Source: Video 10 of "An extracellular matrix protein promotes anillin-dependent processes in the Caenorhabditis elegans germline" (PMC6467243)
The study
The authors use fluorescent strains, RNAi, a him-4 mutant and live confocal imaging of young adult hermaphrodites, anaesthetised with tetramisole, to ask whether and how a secreted matrix protein affects germ cell membranes and cytokinesis.

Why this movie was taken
To follow HIM-4 together with membranes and chromosomes in dividing germ cells. No RNAi or mutation is named for this movie. Three panels show the same field: left, mCherry::HIS (histone, chromosomes) and mCherry::PH (membrane), both in one grey channel; middle, HIM-4 tagged with GFP, in grey (labelled HIM-4::GFP in the frames, GFP::HIM-4 in the caption); right, merge, with mCherry red and GFP green. The printed clock runs from 00:00 to 15:00 over 91 frames, which fits minutes:seconds at about 10 s per frame. No scale bar is visible in the frames shown.

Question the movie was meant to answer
Where is HIM-4 in and around germ cells as they divide, and does its distribution change over time relative to the membranes and chromosomes?

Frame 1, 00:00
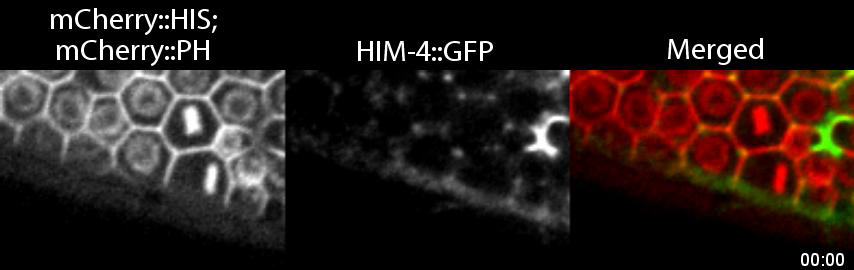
This is the proliferative germline of an adult hermaphrodite, where mitotic germ cells pack together as polygons, joined by shared borders. In the worm gonad these cells are not fully closed: each normally stays connected through a stable opening to a common cytoplasmic core, the rachis, and thin somatic cells and a basement membrane enclose the tissue. Hemicentin (HIM-4) is a secreted matrix protein, known from other work to come from muscle and gonad [PMC8085682], and reported at cleavage furrows of dividing cells [PMC3707829]. The movie asks whether it reaches germ cell membranes as they divide, and whether it moves there during cytokinesis.

Two neighbouring cells are in metaphase: their histone-labelled chromosomes form compact plates in dark, cleared cytoplasm, and PH-marked membranes show no furrow. Most neighbours are in interphase or early prophase, with round nuclei whose chromatin surrounds a darker centre, probably the nucleolus. HIM-4 lines the gonad's outer edge, consistent with matrix there, and lies as faint puncta, some at cell borders and corners. It is not enriched on either metaphase cell. The strongest HIM-4 forms a branched mass around one rounded profile nearby. It could be matrix trapped between cells, processes of the distal tip cell, which intercalate between germ cells [PMC3929564], or HIM-4 along the rachis, where it has also been reported [PMC8085682]; one frame cannot distinguish these.

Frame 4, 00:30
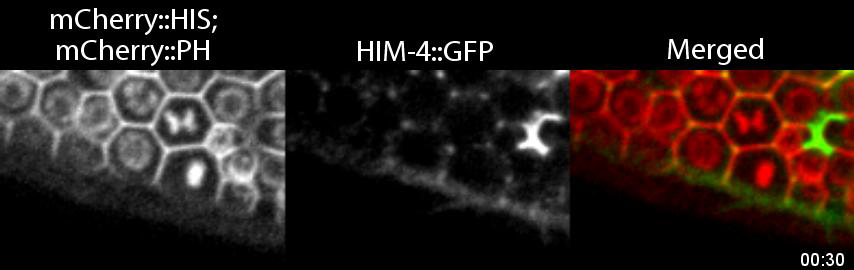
The upper of the two metaphase cells has entered anaphase. Its single plate broadens by 00:10 and splits into two sets by 00:20, and the sets are farther apart by 00:30. An abrupt split like this fits separase cutting the cohesin between sister chromatids, after which the spindle draws them apart. The edges of each set bend toward its pole while the middles lag close together, probably because the sisters have only just parted.

The lower cell's plate becomes shorter and thicker by 00:30. The upper cell's plate did much the same just before it split, so the lower cell may also be at anaphase onset, although a tilting plate would look alike.

PH-marked membrane in both cells still shows no furrow. HIM-4 stays at the gonad edge, in puncta at cell corners and in the branched mass, with no visible recruitment to the dividing cells. Chromosome separation therefore begins without any detectable redistribution of HIM-4 in this plane.

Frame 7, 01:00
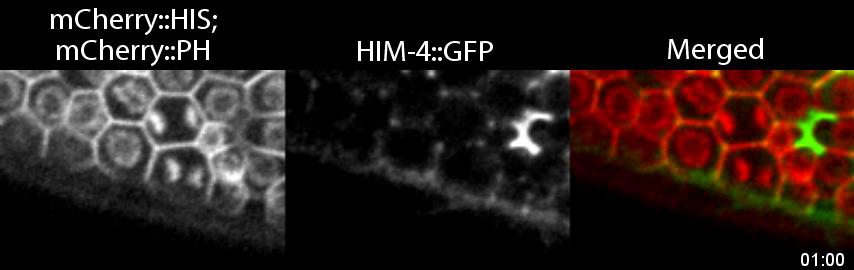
Both neighbours are now in anaphase, the lower cell about 30 s behind the upper. The lower cell's chromosome mass becomes notched at 00:40, resolves into two sets by 00:50 and is clearly parted by 01:00, confirming that its earlier thickening was the approach to anaphase. Such close timing might reflect a recent common division or mitotic regulators shared through the rachis, but two cells could also coincide by chance.

In the upper cell, the sister sets move apart fastest between 00:30 and 00:40, then slow as they near opposite cell borders. The spindle has probably completed most of its pulling, although without labelled poles, chromosome-to-pole movement cannot be separated from spindle elongation. The cell has not obviously lengthened.

PH-marked membrane still shows no clear furrow between the sets. HIM-4 remains at the gonad edge, in corner puncta and in the branched mass, with no equatorial enrichment. In this plane, chromosome segregation is thus well advanced before any visible HIM-4 recruitment.

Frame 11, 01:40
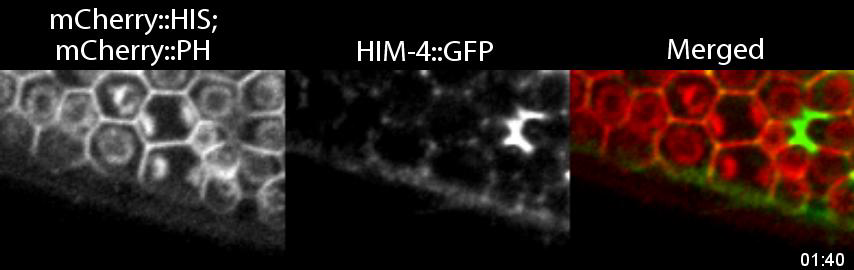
The two dividing cells are carrying their sister chromosomes to the far ends of the cell. In the upper cell, the sets already lay near opposite borders and by 01:20 to 01:40 rest almost against the PH-marked membrane, leaving a wide cleared middle. The lower cell's sets keep separating; the one nearer the branched HIM-4 mass blurs as it nears its border, probably because that pole tilts out of the focal plane.

A third germ cell, bordering the upper one, is progressing through mitosis. Its patchy chromatin gathers from 01:10 into a bright, uneven bar with trailing material by 01:40. This fits prometaphase, with microtubules drawing chromosomes toward a plate, although nuclear envelope breakdown is not marked here.

No furrow is evident: the borders flanking the upper cell's middle stay straight. HIM-4 keeps its edge, corner and branched-mass pattern, without equatorial enrichment. Late chromosome segregation therefore still precedes any visible ingression or HIM-4 recruitment in this plane.

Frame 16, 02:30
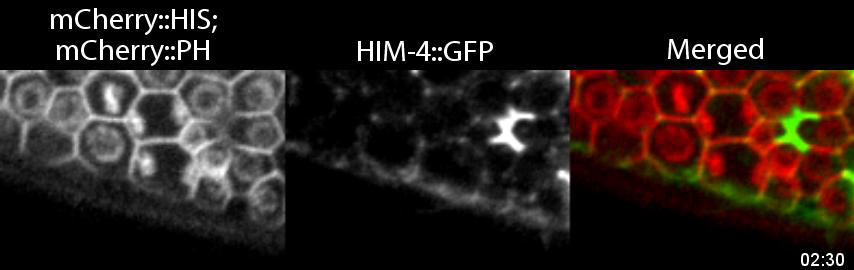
The third germ cell is completing chromosome congression. Its chromatin is still a loose, ragged mass at 01:50, then shifts in outline and tilt until it forms a compact plate by 02:30. This fits microtubules capturing and centring the last chromosomes while the spindle turns or rocks, although some of the flicker could be the plate passing through focus. The cell appears to have reached metaphase, about 80 s after its chromatin began to gather, and its sisters remain together.

The two earlier dividers have stopped separating their chromosomes appreciably. The upper cell's sets stay pressed near opposite borders, and the lower cell's clearer set becomes shorter and rounder near its border. They are probably in late anaphase or early telophase, but nuclear reformation is not visible.

Roughly two minutes after the upper cell's anaphase onset, the PH-marked borders flanking its equator remain straight. Any contractile ring has not visibly bent the membrane in this plane, and HIM-4 shows no new enrichment there, keeping its edge, corner and branched-mass pattern.

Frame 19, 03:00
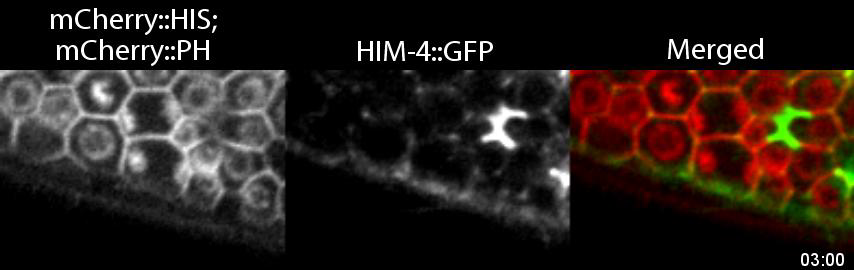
The third germ cell is still in mitosis with its sister chromosomes together, but its metaphase plate is not steady. The chromosomes form a sharp, edge-on bar at 02:40, bow by 02:50 and appear as a crescent at 03:00. The spindle is probably turning or tilting, so that the plate is seen obliquely; chromosomes arranged as a belt around the spindle would then look like an open ring. Bending of the plate itself could contribute. There are no two separate sets, so this is not evidence of anaphase.

In the two earlier dividers, the separated chromosomes hold their positions near opposite borders. PH-marked membrane flanking the upper cell's equator shows only slight, fluctuating curvature and no sustained inward fold, about two and a half minutes after its anaphase onset. HIM-4 may be starting to build up on the lower cell: along its outer surface the gonad-edge signal has nearly doubled since 01:40, while the edge on the side away from the branched mass has barely changed. This rise is broad and not yet focused at the equator, and a small focus change could contribute. Faint signal inside the lower cell's cleared middle is too weak and variable to count as recruitment.

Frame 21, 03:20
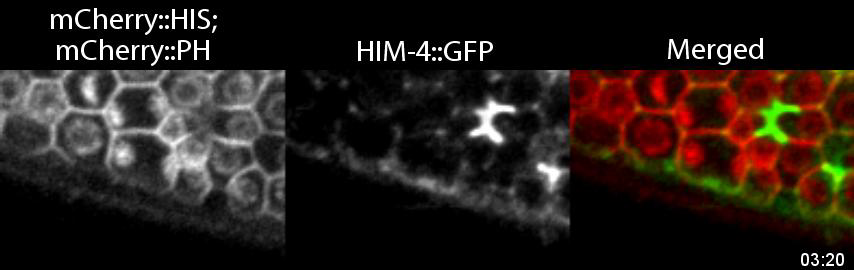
The third germ cell keeps its sister chromosomes together while its metaphase plate continues to reorient. The crescent seen at 03:00 closes into a broad patch by 03:10 and a slightly curved, nearly edge-on bar by 03:20. This quick return favours a spindle rocking or tilting through the focal plane over lasting plate deformation, and there is still no sign of anaphase.

The two earlier dividers hold their chromosome sets near opposite borders. Their PH-marked membranes show no sustained fold at the equator, about three minutes after the upper cell's anaphase onset. HIM-4 on the lower cell's outer surface keeps brightening, and its maximum now lies roughly midway between the chromosome sets. The matrix is probably beginning to gather over the equator before any fold is visible, although this cell's outer membrane is also coming into sharper focus. The upper cell's equator has no comparable signal.

As the tissue drifts, a second strong HIM-4 deposit comes more fully into view, with short arms wedged between germ cells. Like the first mass, it keeps its general form and travels with the surrounding cells, so this is not new accumulation. The arms fit material filling gaps where cells meet, either trapped matrix or matrix-coated somatic processes.

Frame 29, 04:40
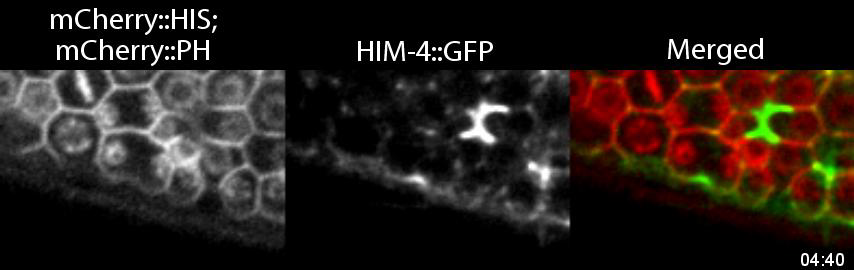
The lower divider is entering telophase, and HIM-4 is concentrating on its outer surface, roughly midway between its chromosome sets. The broad brightening seen at 03:20 tightens by 03:50 to 04:00 and is a compact, inward-bowed arc by 04:40, about two and a half to three times as bright as the edge beside it. The PH-marked outer border begins dipping there, which fits early furrowing from the gonad-edge side. Existing matrix is probably gathering in the groove or binding the furrow membrane, though focus drift could contribute because this outer membrane became sharper over the same minutes.

Its clearer chromosome set rounds and shows a darker centre by 04:40, suggesting decondensation and nuclear reassembly. The upper divider's sets also become more diffuse, and its flanking borders have at most begun to bow inward. A faint HIM-4 haze has grown inside this cell, beneath the border facing away from the lower cell, and along the border the two cells share, so matrix may be starting to gather here too, without any focused cap. The third cell now holds a sharp metaphase plate that still tilts, with its sisters together.

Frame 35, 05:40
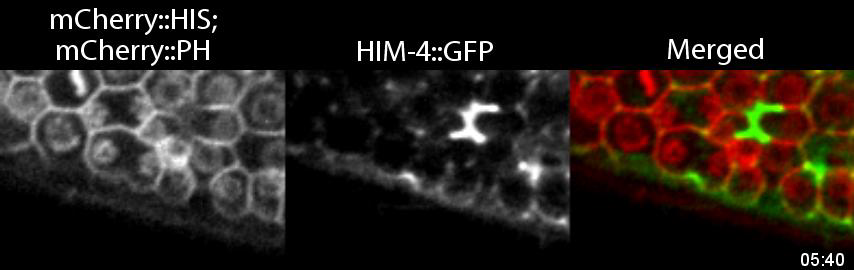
The lower divider is deepening a one-sided furrow, and HIM-4 is staying in its groove. The compact HIM-4 arc bows further inward by 05:00 and becomes a small hook or cap by 05:10 to 05:40, following the dip in the PH-marked outer border between the two chromosome sets. This persistence makes focus drift a weaker explanation for the earlier accumulation. Matrix already gathered there is probably being carried inward by actomyosin contraction; the signal is now near the top of the display range, so further accumulation cannot be judged. HIM-4 might also help hold or stabilise the furrow, but this movie alone cannot show that. The opposite border shows no matching fold.

The upper divider has begun to furrow as well, from both sides. The borders flanking its equator bow toward each other, and its middle is about a sixth narrower than at 03:00. Diffuse HIM-4 thickens beneath one of these borders and along the border shared with the lower cell. The haze probably comes from furrow surface just above or below the focal plane.

Both of the lower cell's chromosome sets now look rounded, and the clearer one keeps its darker centre, consistent with continuing nuclear reassembly. The third cell remains in metaphase, its plate intact.

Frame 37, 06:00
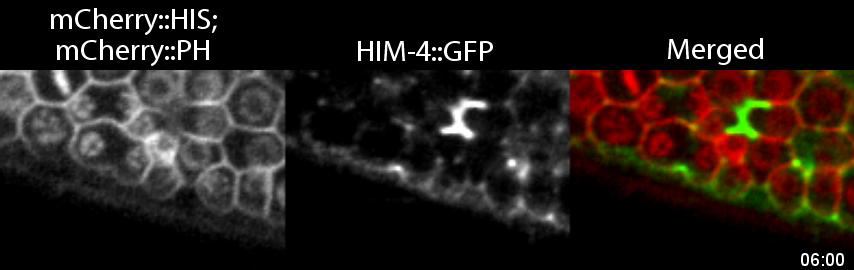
Both dividers are still drawing in at their equators. In the lower cell the HIM-4 hook stays seated in the groove and lies slightly closer to the cell's opposite border at 06:00 than at 05:40, so the one-sided furrow is probably still deepening. Because the tissue drifts quickly over these 20 s, a small change of plane could exaggerate the step. The opposite border still shows no matching HIM-4 cap. Matrix that keeps its place at the furrow tip while the membrane moves is probably attached to that membrane or confined in the fold.

The upper divider is in telophase and is furrowing from both sides: its middle is now about a quarter narrower than before furrowing, with both flanking borders curved inward. Its clearer chromosome set, a diffuse patch at 05:40, looks rounder by 05:50 to 06:00, consistent with decondensation and nuclear reassembly. A broad patch of HIM-4 sits beneath one flanking border, and a fainter band runs along the other, neither yet focused at a furrow tip.

The third cell remains in metaphase with its plate intact. The second HIM-4 deposit dims and looks more punctate, which could be a small focus change rather than loss of matrix.

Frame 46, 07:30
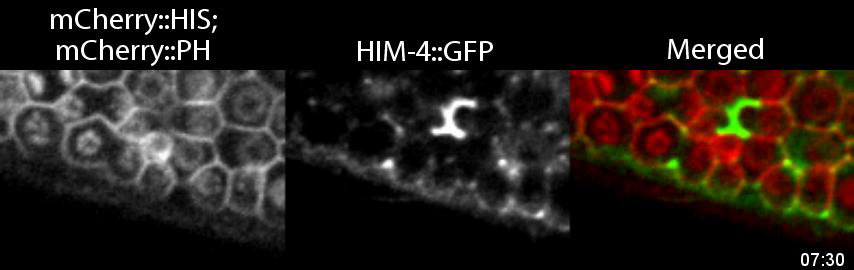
The third germ cell has entered anaphase. Its plate is still a single bar at 06:20, thickens at 06:30 to 06:40, splits by 06:50 and has become two parallel sets by 07:00, which move farther apart by 07:30. Its sisters stayed together for roughly four minutes after the first compact plate, probably until the last kinetochores attached and checkpoint inhibition lifted, allowing separase to cut cohesin. In other work, control germ cells average about five minutes from nuclear envelope breakdown to anaphase [PMC11706408], so this cell is not obviously delayed.

In the lower divider, the HIM-4 hook moves inward and condenses into a compact wedge whose tip points between the daughter nuclei. The matrix is probably being packed into a narrowing groove as contraction continues. From the corner on the opposite border, a faint HIM-4 strand begins to turn inward by 07:10 to 07:30, hinting at a second, weaker side to the furrow; the daughters are not visibly sealed apart.

The upper divider's two-sided furrow sharpens. Its flanking borders now point toward each other and its middle has lost about a third of its width. HIM-4 forms a distinct focus at the furrow tip on the border shared with the lower cell, and a denser but still diffuse patch lies beneath the opposite tip. Its clearer nucleus has a darker centre, supporting nuclear reassembly.

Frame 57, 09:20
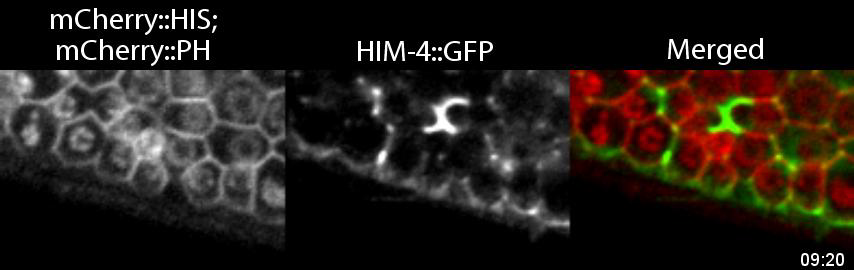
The lower divider is extending its one-sided furrow into a partition, and HIM-4 now spans the gap between the daughters. The matrix wedge lengthens into a short rod by 08:10. A fainter HIM-4 strand, already reaching from the opposite corner toward the wedge by 07:50, links the two and strengthens. The strand runs between the daughter nuclei where a faint PH-marked boundary is only just becoming visible at 09:20, so matrix has probably been drawn in or has spread between the new membranes, and bright HIM-4 just out of focus may show before the membrane does. This plane cannot tell whether each daughter keeps its rachis opening.

The upper divider continues to narrow from both sides, its middle reaching about half its original width. The HIM-4 focus at the shared-border tip brightens, and the diffuse patch at the opposite tip contracts into a bright punctum by 09:00. By 09:20 a bridge joins the two between the daughter nuclei. This fits furrow sides converging with matrix at their tips, and a second example argues against coincidental trapping. In both cells, focused HIM-4 appears minutes after anaphase onset.

Beside the lower divider, another germ cell's chromatin gathers into a ragged bar, probably prometaphase.

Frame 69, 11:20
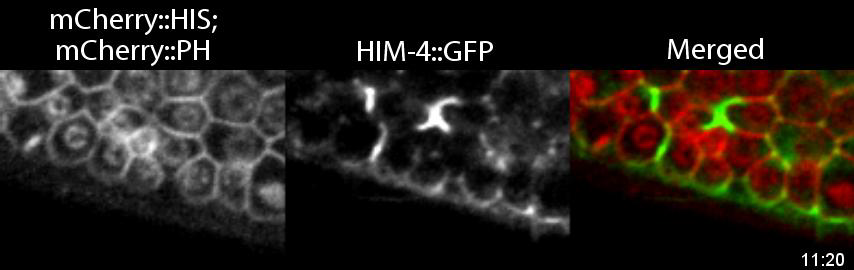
The upper divider closes its middle with a partition, and a continuous band of HIM-4 fills it. The two puncta at the furrow tips, already bridged at 09:20, merge into one solid bar by about 10:20. The in-plane furrow stops narrowing by about 10:00 at a little under half the original width, so the last gap is not closed by these two sides meeting. A PH-marked line appears across it instead, faint at 09:50 to 10:20 and clear by 11:20. The partition is probably completed by furrow membrane arriving from above or below this plane, carrying HIM-4 with it, or the tissue may shift slightly into it. The band could lie in the cleft between the new daughter membranes, but their separation is not resolved.

The lower pair gains a PH-marked boundary over the same minutes, and its HIM-4 rod lengthens and blends into the strand along it. Neither case shows that HIM-4 stabilises the partition.

The third divider, about four minutes into anaphase and partly out of view, now also gains HIM-4: a faint patch thickens along its border between the separated chromosome sets. The neighbouring prometaphase cell gathers its chromatin into a narrow metaphase plate by 10:20 to 10:40, with no focused HIM-4 at its equator.

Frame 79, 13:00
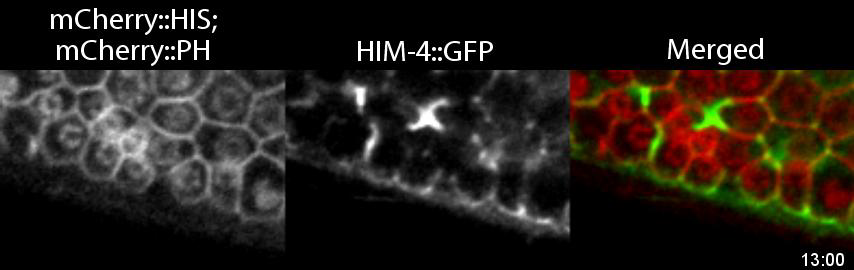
The two divided cells are keeping HIM-4 at their new daughter boundaries instead of clearing it once furrowing is over. In the upper pair the PH-marked partition becomes a sharp, complete line by 13:00, and the HIM-4 on it becomes a wedge, broad at one end and tapering toward the lower pair. In the lower pair HIM-4 stays a gently curved rod along the strengthening PH-marked border, about as long and bright as before. Both drift with their cells as a unit, which fits matrix anchored to membrane or held in a narrow cleft. Recruitment has probably slowed after minutes of build-up, although a balanced exchange would look the same and the brightest signal is at the display limit. The older branched deposit also persists, with somewhat thinner arms, so persistence alone does not show a cytokinesis-specific role.

The third divider keeps a faint HIM-4 band between its chromosome sets, a third, weaker case of HIM-4 arriving after segregation. The metaphase cell beside the lower pair keeps its sister chromosomes together. Its plate turns more upright and looks fainter by 13:00, probably through spindle tilting or a small focus change, with no anaphase split, and its middle still lacks focused HIM-4.

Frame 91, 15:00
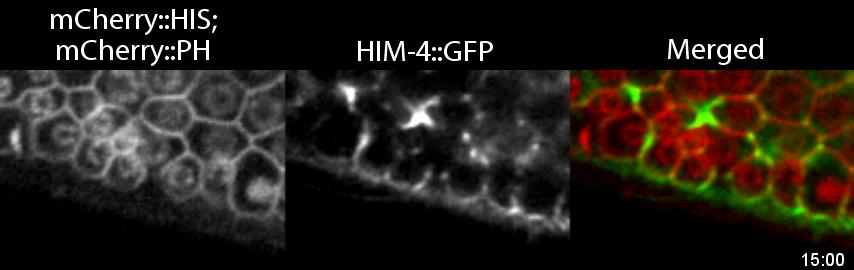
The lower pair's HIM-4 is becoming continuous with the matrix around the gonad. At 13:00 the rod's outer end only tapers toward the gonad edge. By 14:00 it runs smoothly into the edge layer, while its inner end thins and fades, so the bright part is about a quarter shorter. It now resembles a longer version of the HIM-4 spurs between neighbouring germ cells, so the former furrow may be turning into an ordinary matrix-lined border, though a slight tilt of the boundary could contribute. The upper pair keeps its bright wedge. The branched mass has lost some of its brightest area and its arms are thinner, through matrix loss, bleaching or a focus change.

The metaphase cell's plate almost disappears at 14:00 and is sharp again by 15:00, so its fading was probably tilt or focus. Its sisters have stayed together for over four minutes, and no HIM-4 focus marks its middle. At the other end of the row, a large cell has held a compact chromatin mass in cleared cytoplasm since it came into view before 09:00, with no split, so it is in a long prometaphase or its plate is seen face-on; it too lacks HIM-4 inside. Across the movie, HIM-4 gathers between separating daughters after segregation and persists; whether it is needed there is untested here.

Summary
The proliferative germline keeps producing germ cells inside a gonad whose outer edge carries the secreted matrix protein HIM-4. At 00:00 two neighbouring cells hold metaphase plates. The upper splits its sister chromosomes by 00:20 and the lower by 00:50, and both carry the sets toward opposite borders by about 02:30. A third cell congresses, rocks its plate and enters anaphase at about 06:50.

Furrowing follows segregation. The lower cell furrows from the gonad-edge side: HIM-4 brightens there from about 03:00, bows inward by 04:40, forms a wedge by 07:30 and a rod between the daughters by 09:20. The upper cell draws in from both sides from about 05:00, with HIM-4 first diffuse, focused at one furrow tip by 07:30 and at both by 09:00. Narrowing in this plane stops near half width at about 10:00; HIM-4 and then a PH-marked partition fill the rest. Actomyosin contraction probably carries matrix inward. Both deposits persist to 15:00, when the lower merges with the edge matrix. In other work, germ cells stay open to a shared rachis; those openings are not resolved here.

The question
The movie answers this partly. HIM-4 lies along the gonad edge, at germ cell borders and corners, and in strong branched deposits. It shows no focus at either dividing cell's equator in metaphase or early anaphase. Its distribution then changes: it gathers on the lower cell's outer surface two to four minutes after anaphase onset, at the upper cell's furrow tips several minutes after onset, and faintly in the third cell from about 10:30. It lies between both daughter pairs at 09:20 and remains there at 15:00. Enrichment thus follows chromosome segregation in all three. One plane, focus drift and display-saturated signal mean these frames cannot place HIM-4 on the membrane or in the cleft, measure its amount, identify its source or test its function.

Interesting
1. HIM-4 focuses at the lower cell, beside the gonad edge, about three minutes after anaphase onset, but at the upper cell's furrow tip only after about seven, following a diffuse rise from about four. Contact with edge matrix might speed loading. Confidence is low, because there are two cells in one plane and the upper furrow may close partly outside it. Fast z-stacks of many divisions, sorted by distance from the edge, would test this.

2. The lower furrow starts on the matrix-facing side, and its HIM-4 rod ends up resembling the spurs between other edge cells, so some spurs could be relics of earlier divisions. I am fairly confident of the asymmetry in this plane, but the relic idea is a guess. Imaging myosin with HIM-4, then tracking photoconverted HIM-4 for longer, would test both.

3. The two neighbours enter anaphase about 30 s apart. The timing is clear, but shared regulators, recent common ancestry and chance remain possible. Lineage tracking, with anaphase timing compared between sisters, unrelated neighbours and randomised pairs, would separate these; perturbing rachis connections would test sharing.

